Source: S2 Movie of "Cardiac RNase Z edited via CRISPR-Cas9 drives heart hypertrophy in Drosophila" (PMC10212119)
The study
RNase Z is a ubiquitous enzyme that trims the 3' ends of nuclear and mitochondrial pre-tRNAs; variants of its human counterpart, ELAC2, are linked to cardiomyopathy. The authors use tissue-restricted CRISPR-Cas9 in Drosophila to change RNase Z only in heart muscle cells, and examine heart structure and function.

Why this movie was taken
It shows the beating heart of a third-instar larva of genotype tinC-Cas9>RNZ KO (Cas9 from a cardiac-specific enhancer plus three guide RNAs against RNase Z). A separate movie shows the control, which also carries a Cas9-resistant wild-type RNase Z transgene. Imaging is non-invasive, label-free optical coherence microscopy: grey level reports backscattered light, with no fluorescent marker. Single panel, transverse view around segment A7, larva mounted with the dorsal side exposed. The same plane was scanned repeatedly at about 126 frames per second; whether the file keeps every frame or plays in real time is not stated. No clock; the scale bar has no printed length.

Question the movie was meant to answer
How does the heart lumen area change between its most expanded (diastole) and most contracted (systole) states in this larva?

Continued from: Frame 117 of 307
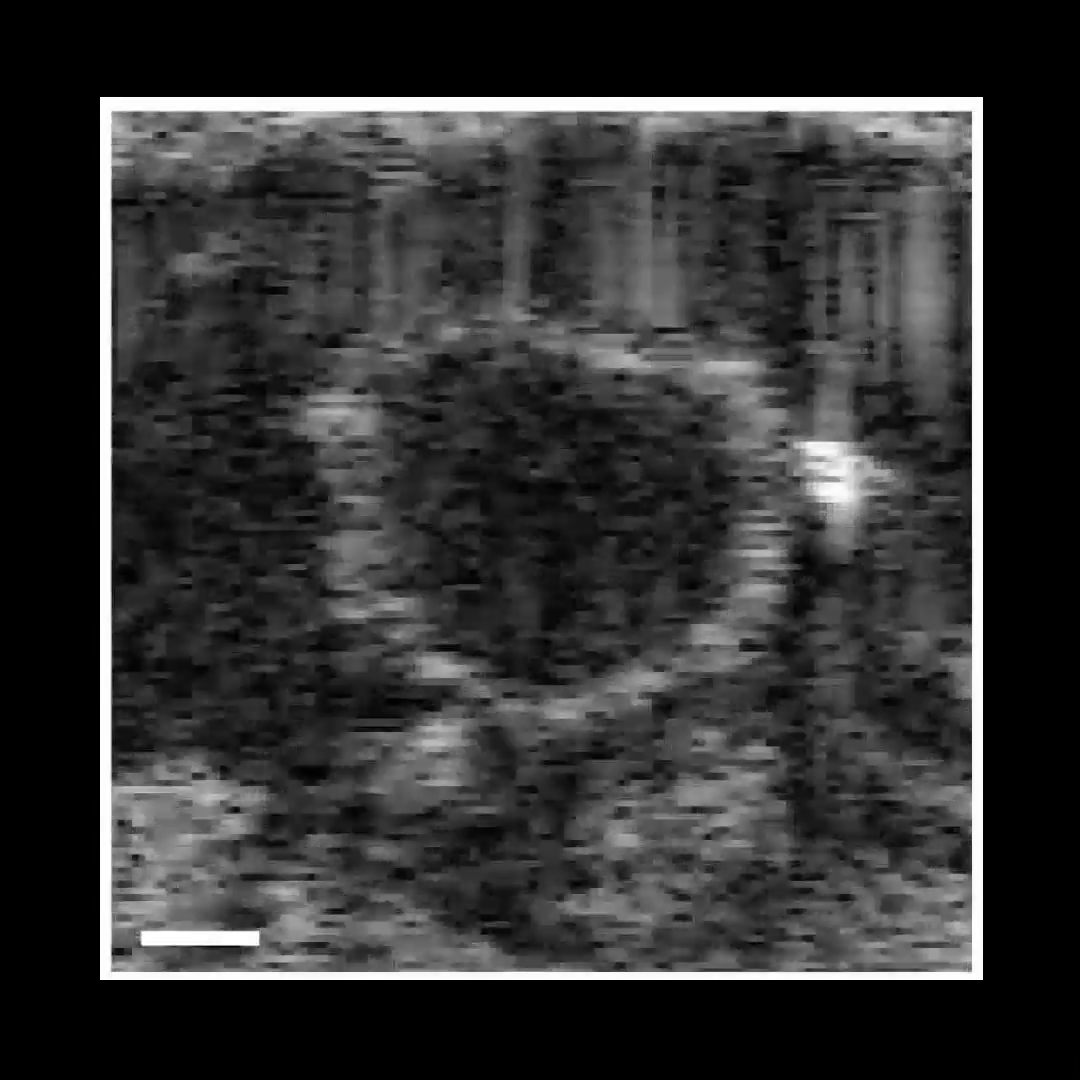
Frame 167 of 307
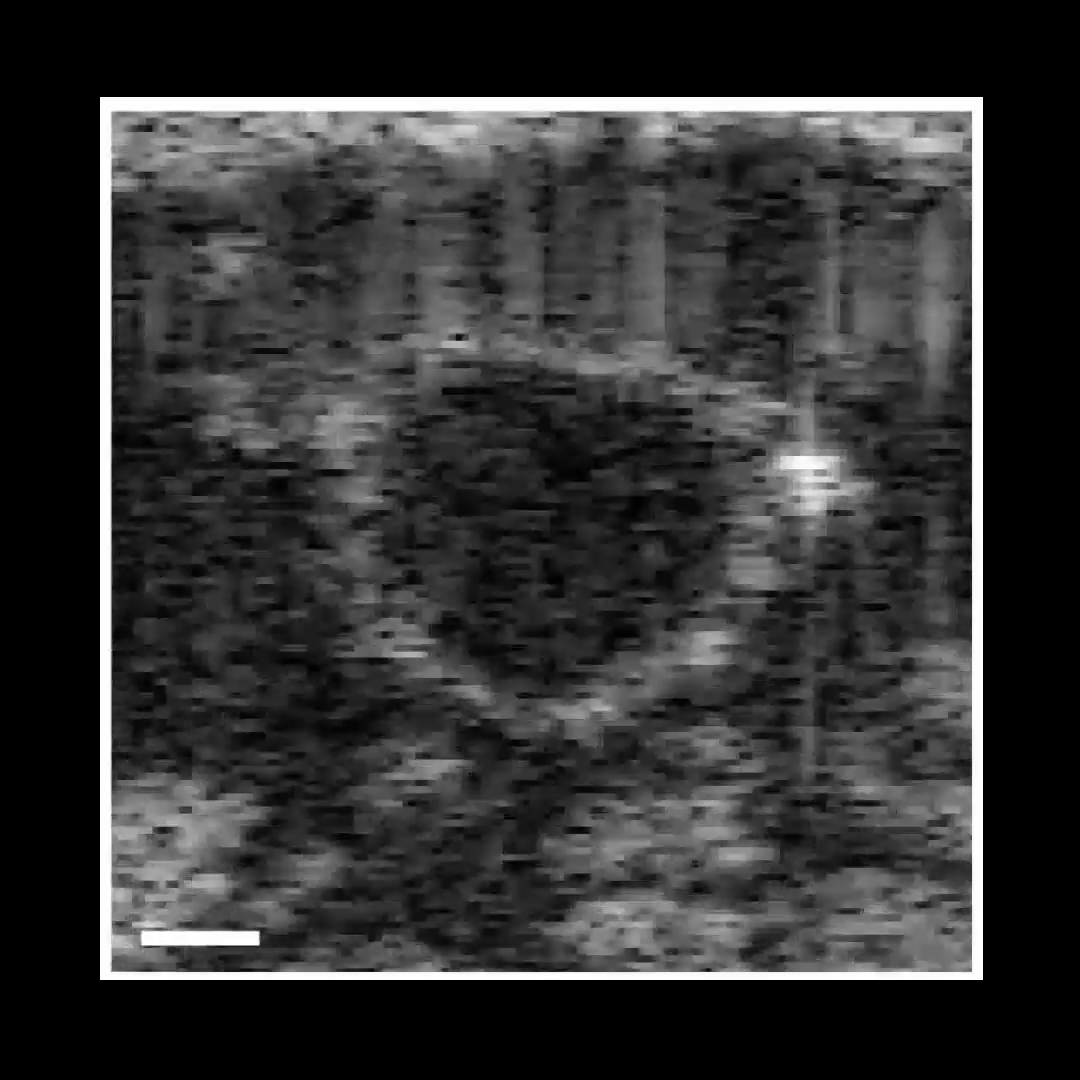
The heart keeps its earlier beat: about four cycles on, the cardiomyocytes again bring the lumen to a little under half its diastolic area, with no visible dilation or loss of squeeze. Filling is still mostly done within about three to four frames and is followed by a plateau, so calcium handling and ATP supply remain adequate for these beats.

Contraction is again staged. The ventral wall rises quickly and then slows while the flanks close in, leaving the ventral lumen tapered. This pattern probably reflects uneven load around the tube rather than uneven cardiomyocyte strength. The roughly matching taper at the previous systole suggests that the rounder chamber in the last note was a difference in phase.

The bright body moves inward with the contracting flank, then springs outward before that flank during filling. This corrects the emphasis on late flank motion opening their gap: differently timed recoil can also separate them, suggesting elastic coupling through neighbouring tissue.

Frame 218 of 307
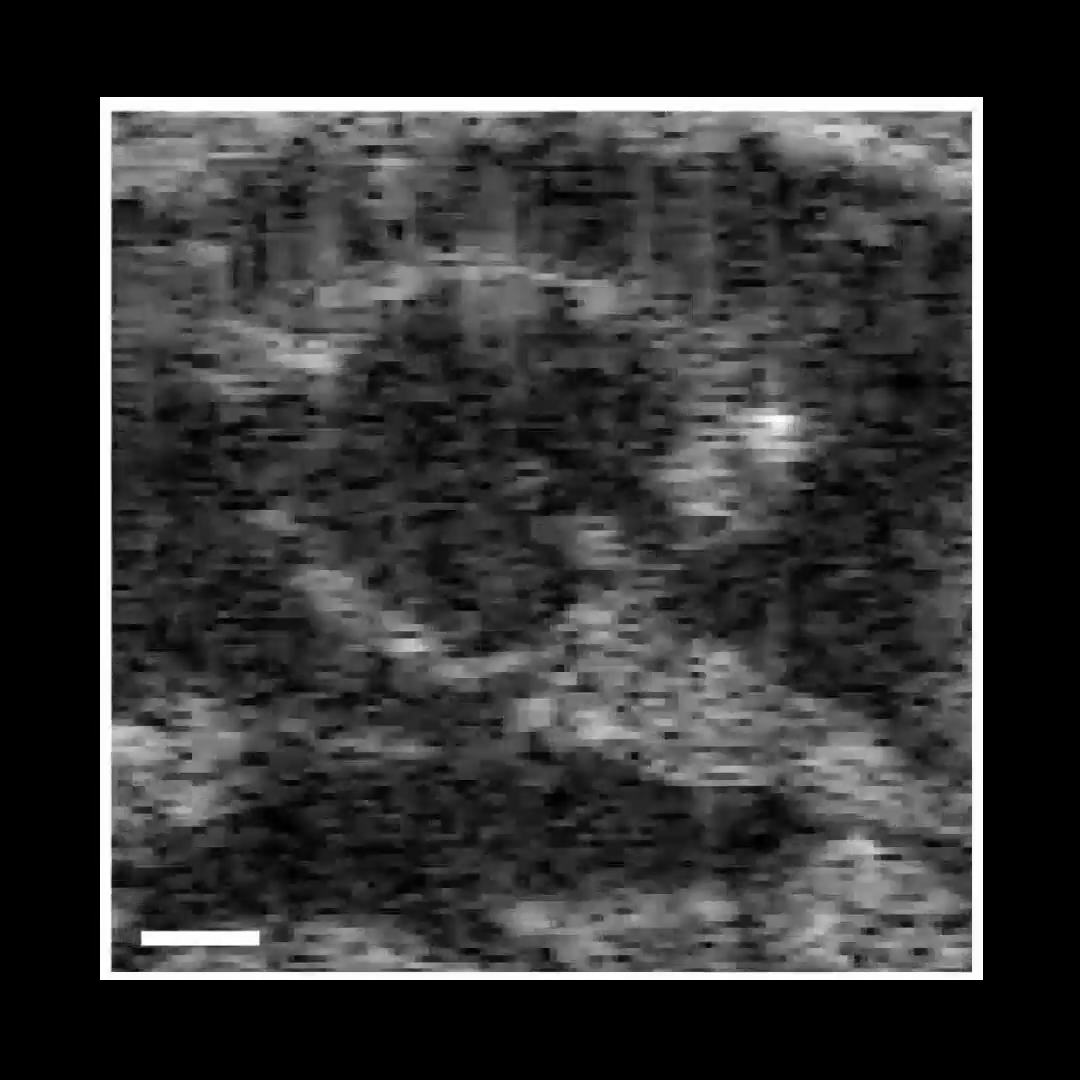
The heart keeps pumping while its surroundings shift around it. About four cycles on at the same rate of about thirteen frames per beat, systole leaves between a little over a third and just under half of the diastolic area, as deep as before or slightly deeper. In the current frame the next squeeze is still under way, with the lumen a little over half its diastolic size. Filling still takes only about three to four frames, followed by a short plateau, so calcium cycling and ATP supply still sustain fast release and a strong squeeze.

The new feature is the chamber's shape. At diastole the cardiomyocyte wall now bulges toward the ventrolateral side away from the bright body, while a wedge of tissue abuts the opposite ventrolateral wall. This wedge forms as filling starts and persists through the plateau and into the squeeze, so it is not simply a beat phase. The heart also sits closer to the cuticle, which now bows more. A body-wall movement probably pushed fat body or another neighbouring tissue against the tube, although a shift of the imaging plane could contribute. The skew therefore probably reflects external load, not remodelling of RNase Z-targeted muscle.

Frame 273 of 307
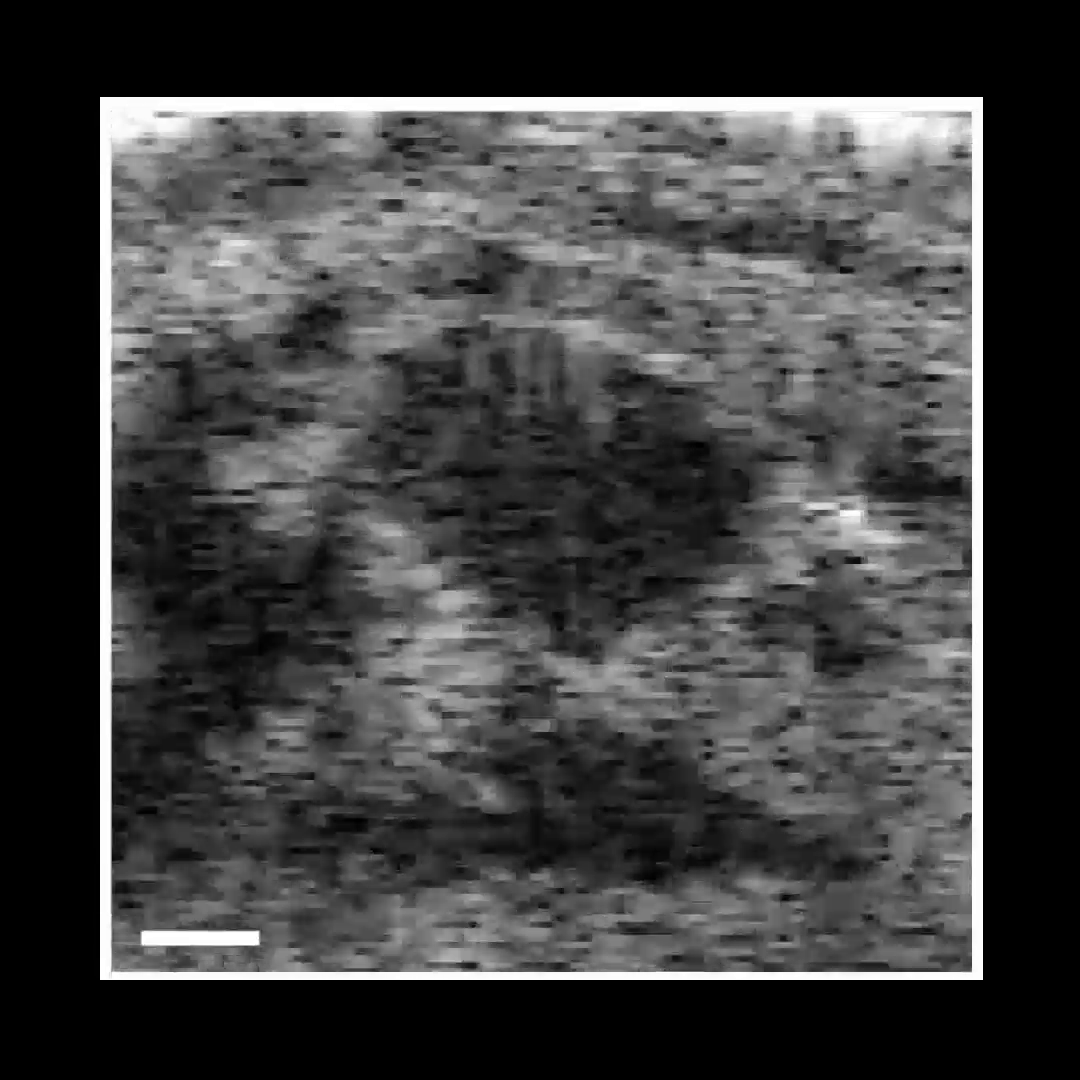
The heart beats more slowly but squeezes further: over about four cycles the beat lengthens from about thirteen to fifteen or sixteen frames. The squeeze itself still takes five to six frames, so the added time lies in filling and diastole. A body-wall movement seems to have changed the load on the heart, or the segment we see: the cuticle arches more, scattering tissue packs both ventrolateral sides, and the previous bulge is gone. Such reversal supports external load over remodelling of RNase Z-targeted muscle. The slowing could be a response of the pacemaker to stretch or nervous input, but nothing here reports that.

At diastole the lumen is smaller than at the start, between three and four scale bars across, yet systole leaves only about 15 to 25% of its area, with edges blurred by the neighbouring tissue. The thicker flank opposite the bright body fits strong cardiomyocyte shortening, although a narrower plane could also deepen the apparent squeeze.

The chamber is now refilling, ventrally tapered and incomplete about five frames after systole, and the two preceding cycles also refilled more slowly than before. Compression by neighbours could resist recoil, and slower calcium removal is possible but untested. A scatterer seen briefly mid-lumen around the start of contraction fits a hemocyte better than ostial valve tissue, though speckle remains possible.

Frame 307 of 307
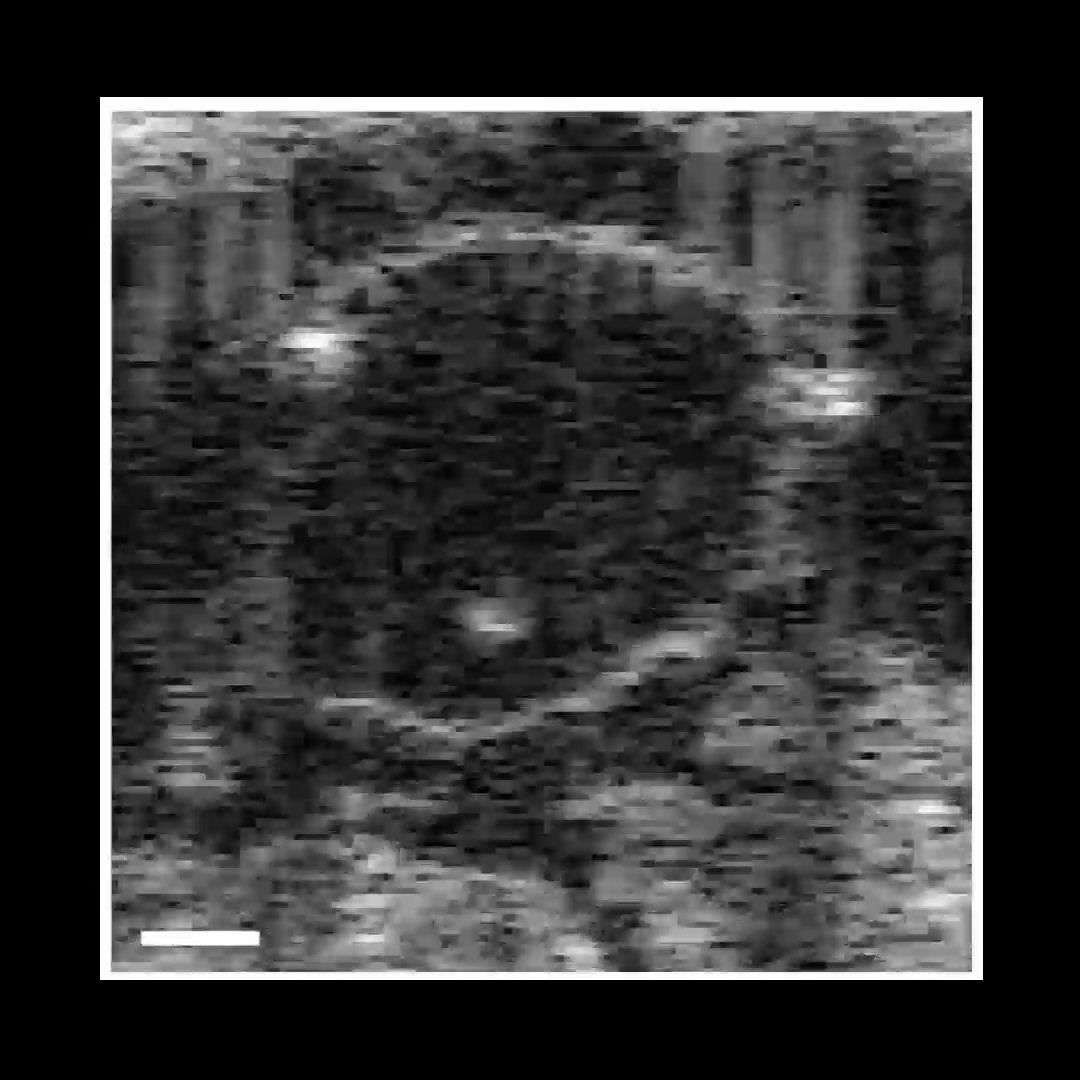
The heart has reopened to a wide lumen after two more squeezes about sixteen frames apart, so the slower rate persists. The chamber again spans about four scale bars, though its area is still some 15% below the first diastole. The earlier systole left about a sixth of a small diastolic lumen. The later one, in a wider plane or under less load, left a clear thick-walled ring with about 30% of the lumen before it, or a fifth of the lumen that follows. The cardiomyocytes then stretch to a thin rim, as expected if cells of constant volume shorten around the tube. Because diastolic size changes between beats, these depths are not evidence that the muscle itself strengthened or weakened.

The first refill is even slower than in the last note, only about half complete after five frames while tissue still flanks the tube. The neighbouring tissue dents the wall before the next contraction, then draws away as the chamber rounds, and the last refill again takes only about three to four frames. Temporary compression therefore explains the slow refills better than failing calcium removal, although the abrupt shift of the tissue also distorts the first one. A compact scatterer appears free in the lumen late in filling, best fitting a hemocyte.

These RNase Z-targeted cells sustain repeated beating, strong shortening and, when unobstructed, rapid relaxation here; whether the chamber is enlarged or impaired needs the control.

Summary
The larval heart is a myogenic tube. Circular myofibrils in its cardiomyocytes squeeze hemolymph onward, then matrix and alary muscles presumably pull the wall open again. The movie starts close to systole (frame 1), reaches diastole around frames 7–9 and systole again at frame 15. Through about frame 200 the heart repeats this cycle about every 13 frames, with fast filling, a short plateau and a staged squeeze; one shallow beat (frames 40–41) is followed by an early one (frame 50). At 126 frames per second that would be nearly ten beats per second, about twice the 277 beats per minute reported for second-instar larvae, with no significant change in the third instar (PMC4565115). The file therefore probably keeps only some frames, perhaps every second one, and seconds cannot be assigned.

From about frame 203 the flanking scattering body leaves its position, drifts ventrally until about frame 267 and moves abruptly dorsally near frames 285–290. A body-wall movement or plane shift probably caused this. Meanwhile the chamber is skewed (frame 218), narrowed (near 273), then wide again (307), and the beat slows to 15–16 frames, mainly by longer filling and diastole. Beating continues throughout, so these RNase Z-targeted cells still shorten and relax.

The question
The movie answers this clearly for this larva in its stable stretch. Lumen area falls from a rounded diastole, about four and a half scale bars from dorsal to ventral wall (frames 7–9), to typically about 44% of that area at systole. The reduction is about 56%, ranging from 48 to 63% between beats. Frames 14 and 62 are just before systole, 117 just after it and 167 at it.

After about frame 206 the answer is less secure. Systole leaves about 15 to 25% of diastolic area from frame 221 to 284 and about 30% at frame 300, but load or plane changed and tissue blurs the edges. In the one control movie, diastolic area is smaller: this larva's stable-stretch diastole is roughly 30 to 40% larger, if the scale bars match. The control's systole leaves only about an eighth. A larger lumen and an incomplete squeeze here fit a dilated, weaker chamber, and larvae carrying cardiomyopathy-linked RNase Z variants also showed larger diastolic and systolic areas (PMC8419712). With one larva each, and a squeeze that changes so much within this movie, the pair cannot prove that RNase Z loss is the cause.

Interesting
1. The squeeze deepens and the beat slows after the surroundings move. Lower load or less filling could allow more complete emptying, or a narrower segment may have entered the plane. Both changes are fairly certain, their cause is not. Volumetric imaging before and after body-wall movement, or in immobilised larvae, would separate these explanations.

2. Scatterers often appear in the lumen during filling, including a compact one at frame 307, but one also appears late in a squeeze (frames 87–88). Hemocytes carried through the plane fit the free-floating ones, while those near both walls could be ostial valve tissue. Confidence is moderate for hemocytes and low for valves. Fluorescent hemocyte and heart-wall markers, imaged together, would tell.

3. Contraction is staged: the ventral wall rises before the flank beside the bright body closes in. The sequence recurs, so it is probably real in this larva. Uneven load or attachment seems likelier than uneven cardiomyocyte strength, but patchy CRISPR editing could also create differences. Calcium imaging around the wall, severing individual attachments, and measuring RNase Z in single cells, with the control alongside, would test this.

